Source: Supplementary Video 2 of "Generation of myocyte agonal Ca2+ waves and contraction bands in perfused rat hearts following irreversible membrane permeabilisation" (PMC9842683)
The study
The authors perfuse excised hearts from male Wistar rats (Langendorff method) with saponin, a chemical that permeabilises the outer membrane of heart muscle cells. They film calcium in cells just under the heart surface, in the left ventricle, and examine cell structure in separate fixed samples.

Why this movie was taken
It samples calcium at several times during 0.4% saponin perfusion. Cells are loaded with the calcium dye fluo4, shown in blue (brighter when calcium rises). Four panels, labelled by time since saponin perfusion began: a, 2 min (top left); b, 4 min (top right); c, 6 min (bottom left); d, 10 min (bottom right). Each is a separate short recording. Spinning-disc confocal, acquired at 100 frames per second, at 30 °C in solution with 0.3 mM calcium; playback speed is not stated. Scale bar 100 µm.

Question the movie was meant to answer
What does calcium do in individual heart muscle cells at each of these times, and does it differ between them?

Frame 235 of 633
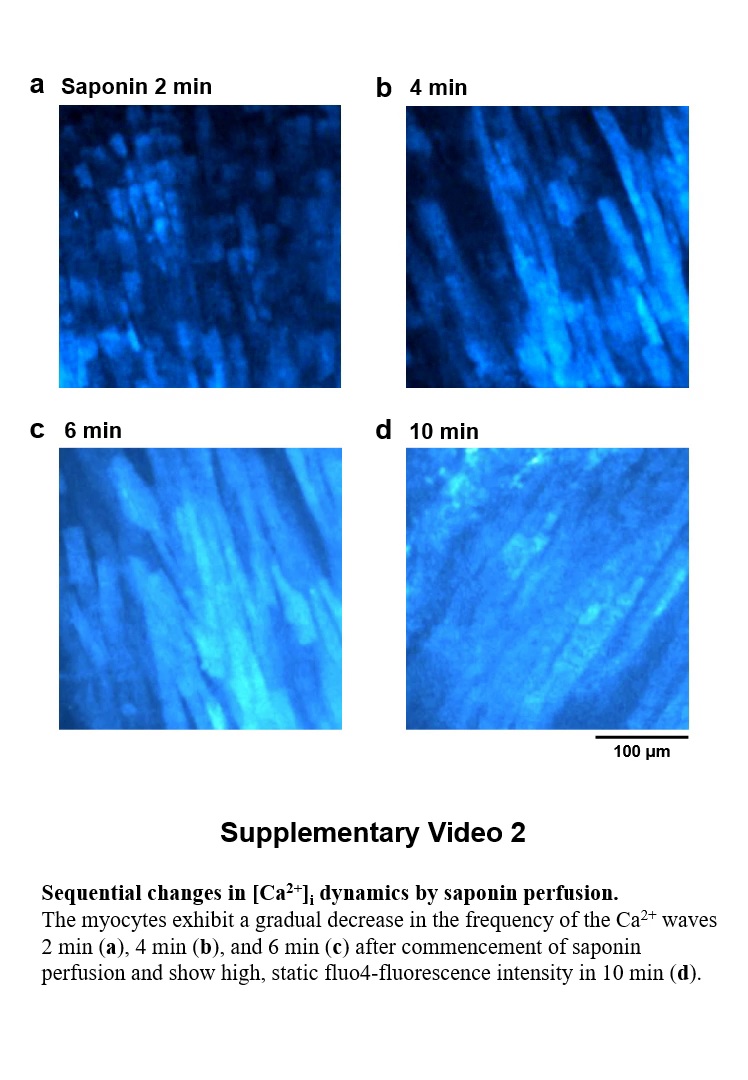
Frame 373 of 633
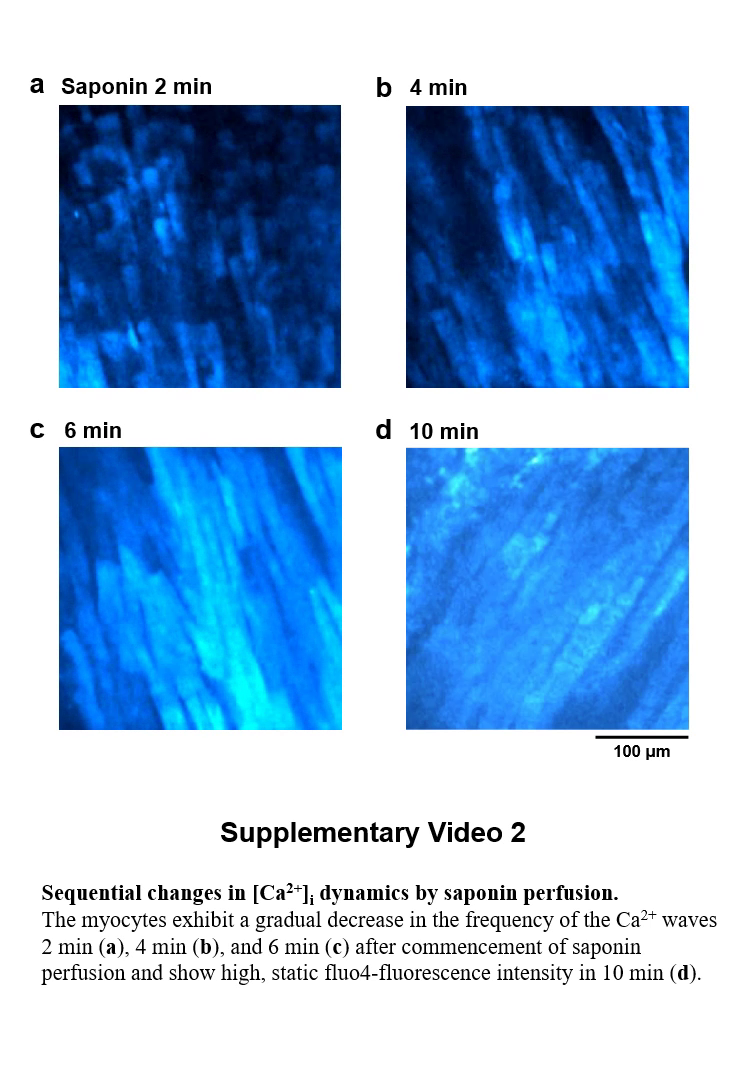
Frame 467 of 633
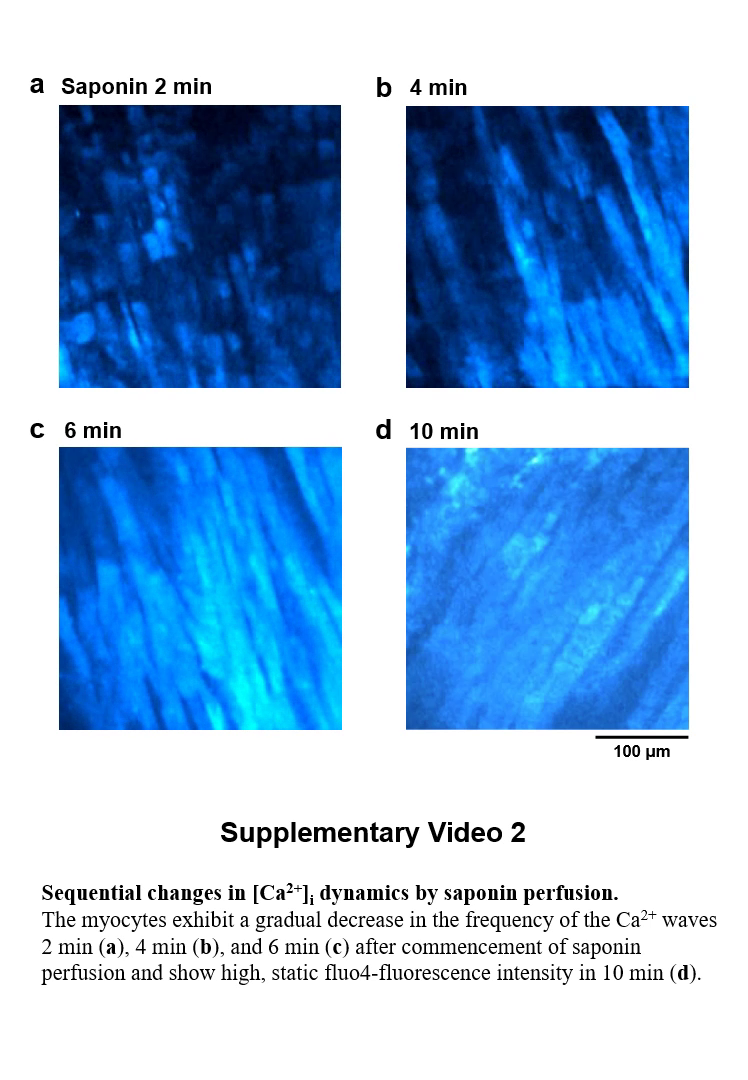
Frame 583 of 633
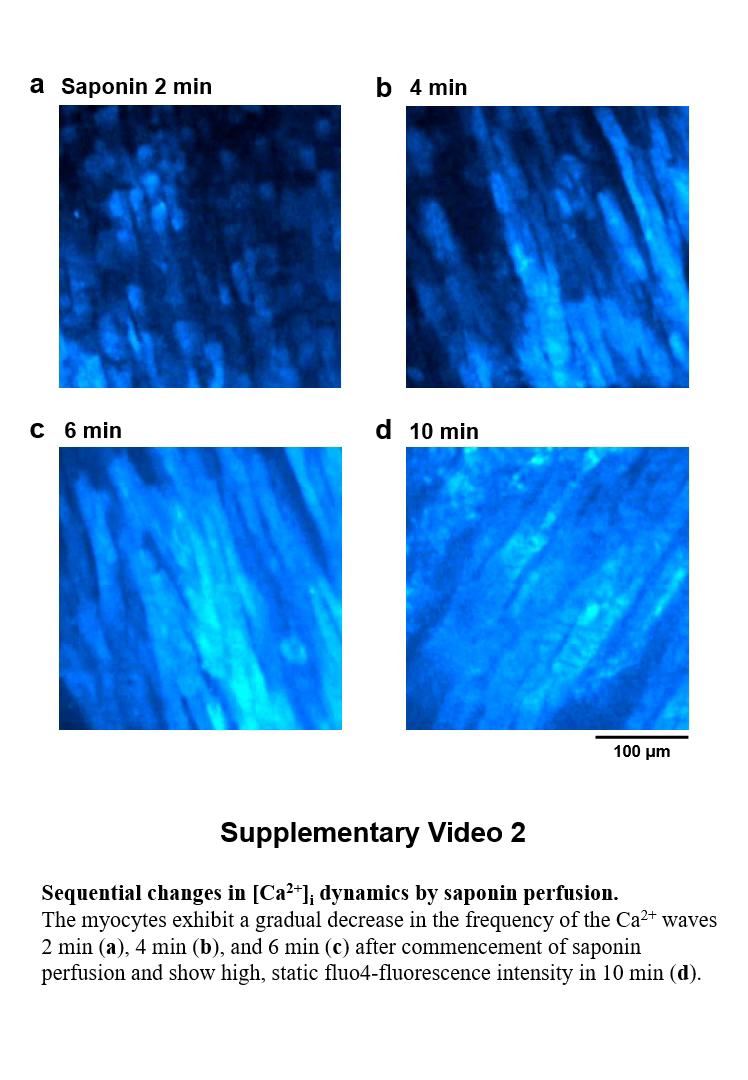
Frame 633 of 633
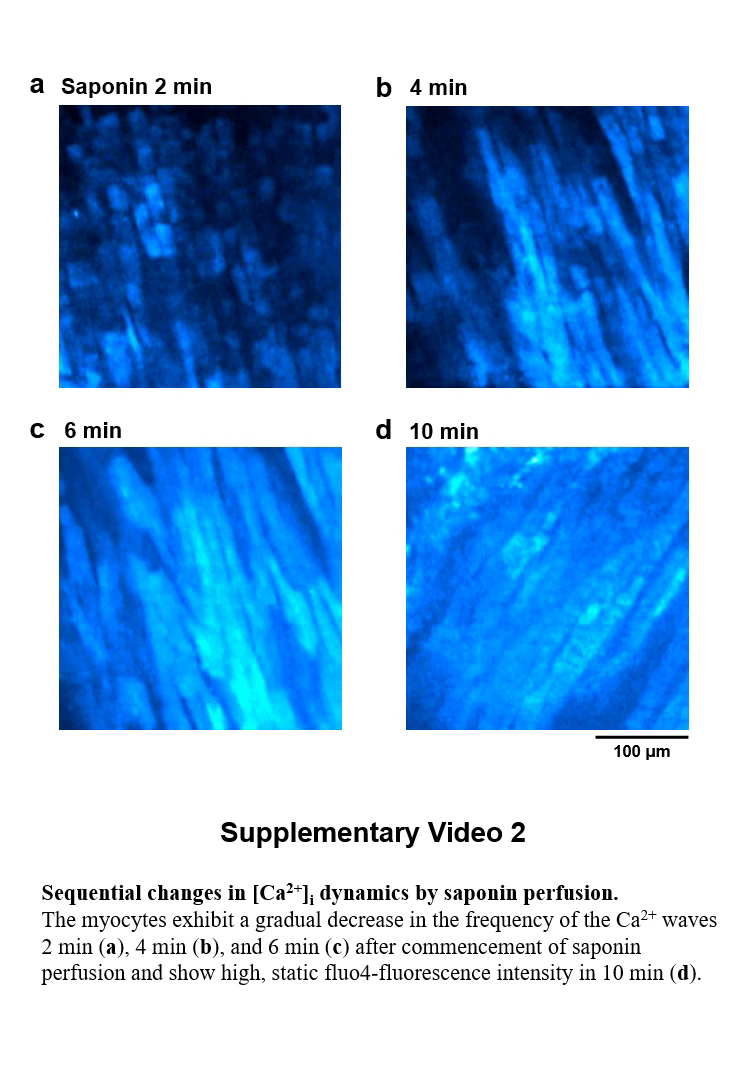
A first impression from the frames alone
Cells keep a strong, cell-shaped fluo4 signal after 10 min in saponin. Seen: at 10 min the tissue is bright throughout, with myocyte outlines still readable and no visible fading during the recording. Established: fluo4 is a small molecule, and a membrane fully skinned by saponin should let small solutes escape. Inference: either holes at this stage pass calcium but retain most dye, or much of the remaining dye is bound or held in organelles. If it is in organelles, the static signal may partly report mitochondria or SR rather than cytosol, which would change the reading of 'high static calcium'.

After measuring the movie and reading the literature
Calcium dye still bright after saponin treatment
Ten minutes after a membrane-puncturing detergent was added, rat heart tissue is still bright with calcium dye and cell shapes are still visible, but the clip lasts only about 5 seconds and the gaps between cells are bright too, so it cannot show how much dye is left or where it sits.

What this movie cannot test comes first: it has no calcium-insensitive dye, no calcium switch and no cell followed from 6 to 10 min. It cannot say how much fluo4 is left or where it sits.

The reader noticed that heart muscle perfused with saponin for 10 minutes is still bright and shows cell outlines. That is seen, in one field. Blue is saturated in about half the pixels, so I used green. Median green is 46, 73, 128 and 126 at 2, 4, 6 and 10 min, on a display scale that may not be shared. At 10 min, 0 of 116 regions wave, against 37/116, 71/106 and 49/111 earlier, and 0 of 116 change by more than 5%.

Several measurements weaken the finding. The 10 min panel is a frozen still until frame 475, and the part that plays lasts about 5-6 seconds (estimated), too short to show dye loss over minutes. The bright-to-dark ratio falls from 5.6 to 2.0 and the darkest regions rise from 12 to 80, so gaps are bright too; haze, rescaling, another field or leaked dye could do this. Only 13 of 116 regions exceed the 6 min wave peak. At 6 min, 15 of 43 quiet regions exceed the wave peak and 28 do not, so 'raised' describes a minority.

The membranes are not simply closed to small dyes: at 5 min propidium iodide labels nuclei across the saponin field shown and none in control (separate hearts). Yet waves continue in 49 of 111 regions at 6 min, so usable cytosolic dye persists in part of that field. My best guess is slow, incomplete loss. Because fluo4 brightens strongly on binding calcium and the bath holds 0.3 mM, a modest residue could look bright (established knowledge plus inference).

Dye in organelles or bound to protein remains possible. Saponin is used elsewhere to remove cytosolic indicator and keep ER dye, and permeabilised cardiomyocytes keep a mitochondrial indicator. Leaning against a mitochondrial source, potential dye falls to about 23% by 10 min, read by the authors as pore opening.

The paper itself reports 'high-static, fluo4-fluorescence intensity' and reads it as calcium overload. It discusses leakage of TMRM and ATP; I found no discussion of fluo4 leakage. The observation is the paper's own result. The caution about dye location is reasonable, rests on a known principle, and is untested. An EGTA switch at 10 min with a co-loaded calcium-insensitive dye would settle it.

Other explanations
1) Mainly dye in mitochondria/SR or bound to protein (about 20%). For: room-temperature AM loading; organelle dye surviving saponin is an established method. Against: whole-cell waves in 49 of 111 regions at 6 min show a large cytosolic component then; TMRM falls to about 23% by 10 min, read by the authors as pore opening, which would tend to release matrix dye. Organelles are not resolved.
2) Holes pass calcium but hold dye back (about 10%). For: shown for small electric-pulse pores in other cells. Against: propidium labels nuclei throughout the one saponin field shown at 5 min and none in control. Its entry needs few molecules and was tested in separate hearts, so partial retention is not excluded.
3) Display scaling, focus or thick-tissue haze as the main cause (about 10%), and a likely contributor. For: blue saturation, raised floor, unstated scaling. Against: 6 min waves are still clear on a similarly bright background.
4) Dye leaked into poorly washed tissue spaces as the main source (about 5%): would raise the floor; cannot be separated here.

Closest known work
Nearest: PMC9842683 (source, opened): same observation, read as calcium overload. Left over: the question of where the dye is, which neither the paper nor this movie answers.
PMC7181174 (passages read): saponin or digitonin is used on purpose to release cytosolic indicator while ER-trapped Mag-Fluo-4 stays; dye leaking from the ER then binds calcium in a high-calcium medium and contaminates the signal. Same principle as the reader's inference; differs in HEK and DT40 cells, low-affinity dye.
PMC8818789 (passages read): permeabilised cardiomyocytes keep a mitochondrial distribution of dihydro-Rhod-2. Same cell class; different dye, isolated cells.
PMC10130871 (passages read): saponin-treated rat myocytes imaged with fluo-3 salt supplied in the bath, in contrast to AM loading of intact cells. Fits, but does not prove, loss of cytosolic dye.
PMC7247012 (passages read): Fluo-4/Calbryte report ion entry through pores too small for YO-PRO-1 or propidium, and the authors suspect dye leakage in badly damaged cells. Same 'ions pass, dyes do not' idea; electric pulses, other cells.

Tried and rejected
Sub-threshold waves or flicker at 10 min: 0 of 116 regions, while the same measure finds waves in all three other panels; remaining variation mostly follows brightness (r=0.76). Matching the 4 and 6 min fields: best correlation 0.48, broad, along the fibre axis, inconclusive, so the rise in floor compares possibly different fields. The banded 10 min cell as contraction bands in fluo4: one cell, uneven spacing (most about 14-19 um), cannot be assigned against the fixed images. 'All quiet 6 min cells are raised': rejected, 15 of 43. Blue intensity: saturated. Two scripts failed on code errors and were rerun.

